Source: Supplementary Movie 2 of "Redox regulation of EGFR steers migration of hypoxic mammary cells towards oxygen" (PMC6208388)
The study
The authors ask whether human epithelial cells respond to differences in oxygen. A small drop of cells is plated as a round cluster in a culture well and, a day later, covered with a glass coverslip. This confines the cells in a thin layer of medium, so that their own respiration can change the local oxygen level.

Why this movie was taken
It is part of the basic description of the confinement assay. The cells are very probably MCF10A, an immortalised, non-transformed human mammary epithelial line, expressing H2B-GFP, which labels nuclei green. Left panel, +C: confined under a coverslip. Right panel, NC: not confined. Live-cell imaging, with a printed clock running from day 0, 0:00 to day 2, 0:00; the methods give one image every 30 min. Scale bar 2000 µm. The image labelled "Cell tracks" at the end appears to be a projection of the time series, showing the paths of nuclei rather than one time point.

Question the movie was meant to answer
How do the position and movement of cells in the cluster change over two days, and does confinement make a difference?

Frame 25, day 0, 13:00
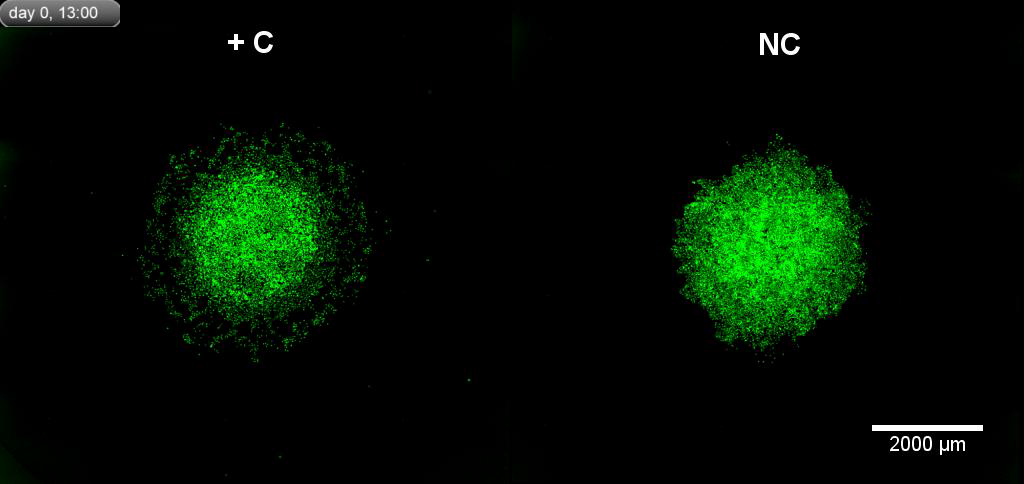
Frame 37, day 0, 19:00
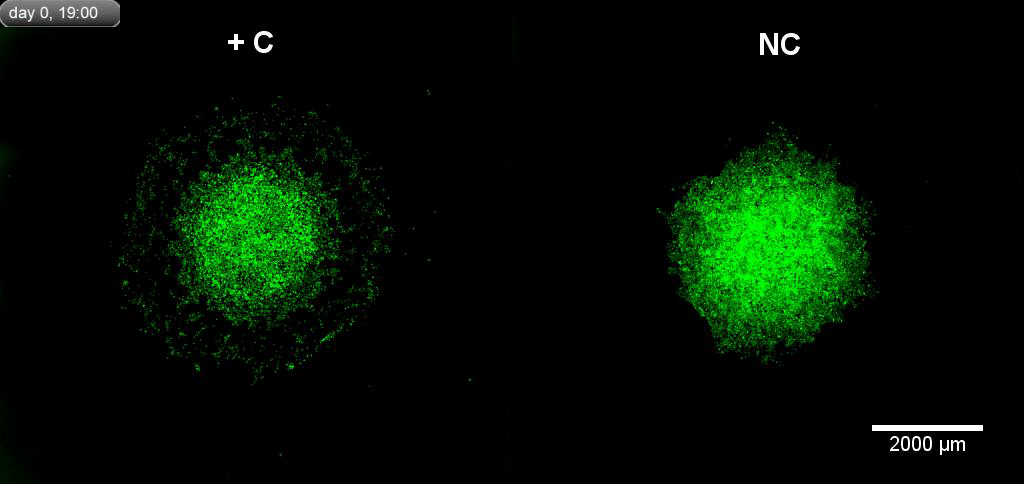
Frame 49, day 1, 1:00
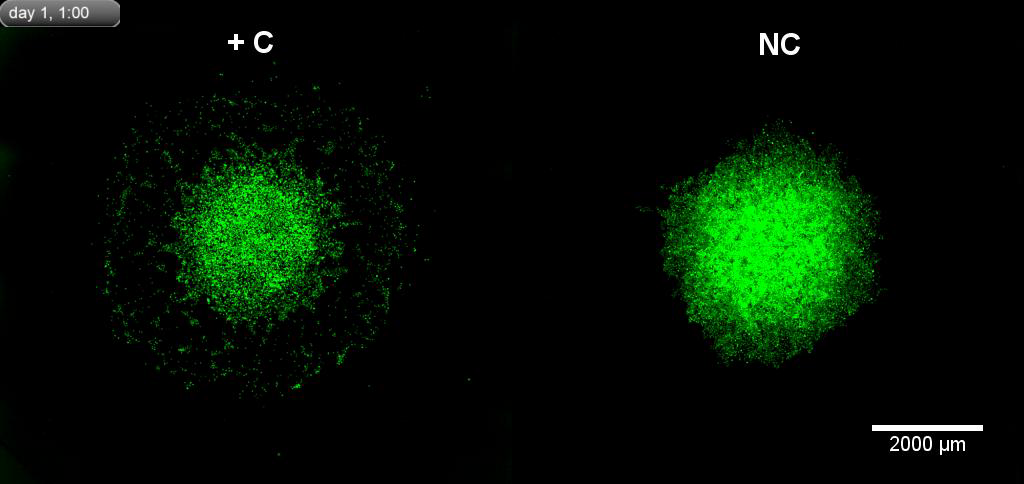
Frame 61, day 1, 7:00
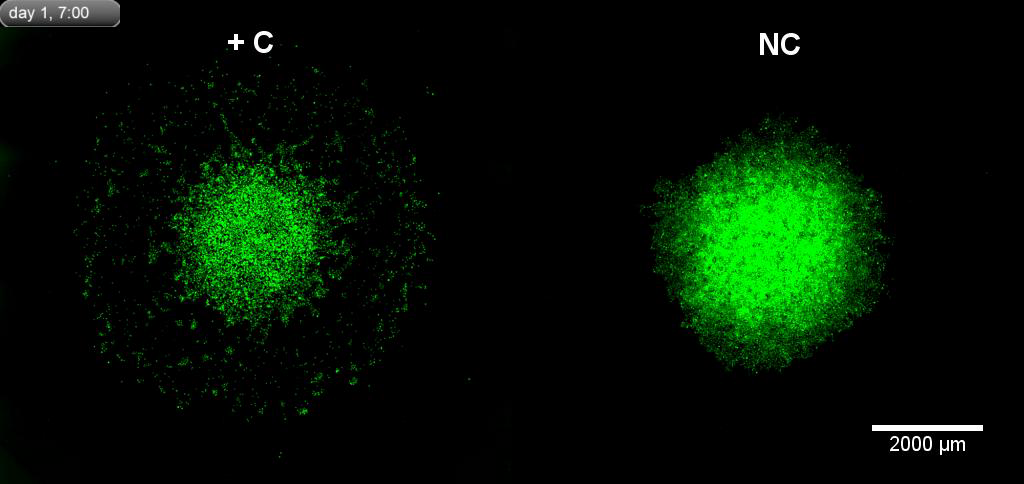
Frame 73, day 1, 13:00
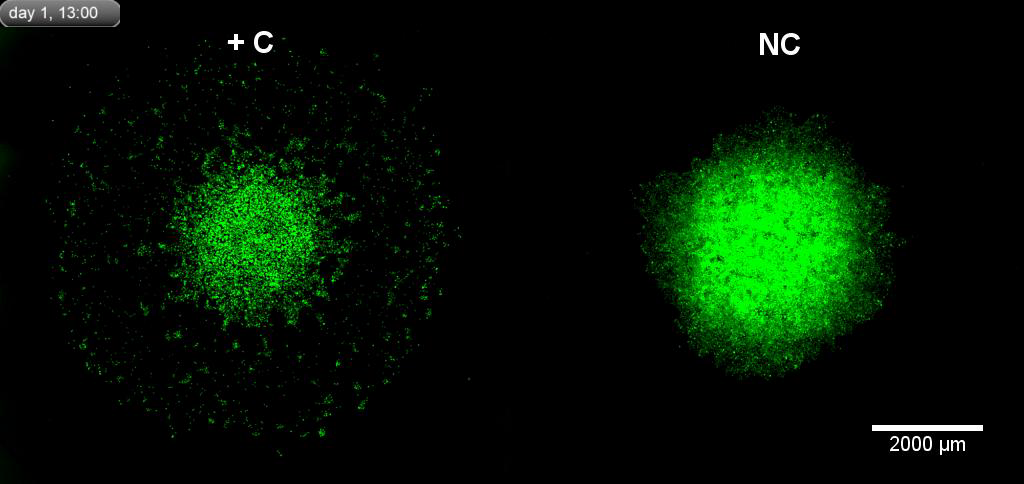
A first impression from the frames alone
Only one ring leaves; the newly exposed core edge never launches a second one. Seen: one cohort detaches as a ring by about day 0, 13:00-19:00. The core edge it leaves behind then becomes the new rim facing sparse space, but it only frays and sheds stragglers, files and clumps, and the core keeps nearly its original width. Inference: if any rim cell facing a gradient leaves, the core should peel inward in successive waves. Its failure to do so suggests that the migrants' wake is depleted, that early deprivation makes core cells less able to move, or that only a band of given width (perhaps the oxygen penetration depth) was ever competent.

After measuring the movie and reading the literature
One main ring leaves; the core mostly stalls
In one disc of breast epithelial cells sealed under glass, a single full ring of cells ran outward while the disc it left behind nearly stopped moving, releasing later cells only slowly and in patches rather than as a second full ring.

The title claim, that the exposed core edge never launches a second wave, does not hold strictly. In the one confined colony, late outward density peaks start near the core in 3 of 8 octants after about 30 h, one of them as dense as first-ring peaks elsewhere, and the belt refills by at least 1.5-fold in 7 of 8. In bright field, wild-type cells in Movie 7 show a slow second hump at about 9 um/h; Movie 3 does not. So a second front is absent in 1 of 2 other movies.

What does hold is that only one complete ring leaves. It separates by 13 h and moves at about 59 um/h, with none in the unconfined colony; 2 of 2 other confined MCF10A movies show the same. A synthetic second ring launched at 22 h with 20% of the first ring's cells was detectable and 5% was not, so smaller, slower or patchy departures are not excluded. The core's half-occupancy radius shrinks 7%; its half-intensity edge retreats about 2-2.5 um/h after 19 h.

Outward bias follows distance from the moving front: about 48 um/h there, 20 a millimetre behind, 11 in the belt, 4 at the core shoulder, with small tangential drift. The core interior barely moves: nuclear patterns correlate 0.91-0.99 over two hours, against about 0.3 in the unconfined colony at the start, although that colony also stills as it packs.

The likely cause, untested here, is that migrants carry the oxygen gradient with them. The interior of another cluster loses oxygen within an hour; at 6-8 h the paper's figures show low H2O2 and uninternalised EGFR inside; and isolated MCF10A cells slow strongly when EGFR is blocked. None of these reaches the period after the ring has left, and the authors could not image oxygen and cells together. Lasting loss of competence in core cells stays open until the coverslip is lifted.

The paper already plots core, trough and one outer peak, and a movie legend says only front cells migrate directionally. The general rule, a wave that consumes its cue and leaves the surplus undirected, is published for self-generated chemotaxis and for covered Dictyostelium colonies. What is left is descriptive: the mammary core stalls where Dictyostelium cells keep walking, and later exits are slow and patchy. The finding is real in outline, overstated in its title and ordinary in its explanation.

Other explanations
1. Lasting loss of competence, injury or death in core cells, independent of later oxygen: about 12%. For: core freezes early and stays so. Against: late exits in 3 of 8 octants, nuclei and about 92% of core signal remain. Untested: no coverslip lift.
2. Leader-follower pull or contact tethering: about 6% as main cause. For: files and arms at the edge. Could set where the patchy exits occur. Untested.
3. Only an intrinsically special rim band was competent: about 4%. Density is lost from about r>1150 um, compatible with position. rho0 cells move when mixed with wt (directionality about 0.8 against 0.35 alone, Fig. 2e), favouring access to the gradient.
4. Continuous peeling hidden by division: about 3%. Slow retreat is real (2-2.5 um/h), but the core pattern does not turn over; mitomycin does not stop migration in the paper. Core cell numbers were not counted.
5. Display, saturation or drift: rejected, and the ring repeats in bright field.
Packing as the cause of core stillness is not excluded: NC also becomes static (0.85-0.90) when dense, though at equal starting density it moved and the confined core did not.

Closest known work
Nearest: PMC4794234 (Tweedy 2016; passages opened): a self-generated gradient gives a directed wave with just enough cells to consume the attractant; surplus cells are left behind, undirected. Same logic; differs in being Dictyostelium and folate, with cells behind still walking.
PMC8378850 (Cochet-Escartin 2021; passages opened): covered Dictyostelium colony, single ring at 1.2 um/min, oxygen fully depleted behind it, stable density left behind. Same assay; there cells behind keep normal speed with low bias.
PMC9667613 (Mikaelian 2022; passages opened): same lab and cells, gradient 'translated outward' with migrants; no second-wave test in the passages read.
PMC8650612, PMC10307954, PMC7066204: search results only.
Left as new: the near-arrest of the mammary core and the slow patchy later exits, both descriptive.

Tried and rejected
Comoving-line variance test: explained variance rose up to the fastest speed tried, so it reacts to shared brightness changes; dropped for synthetic-ring injection. Polar cross-correlation gave no output. Reading octant bands by eye was replaced by peak lists, which reduced the claim to 3 of 8 octants; bands first seen as late exits in octants 0 and 4 lie in mid-belt behind the ring and trace to lagging ring cells rather than to the core. GFP signal as a cell count in the core is not exact, because low oxygen can limit new GFP maturation (established knowledge). Core occupancy saturates, so intensity edges were also used.

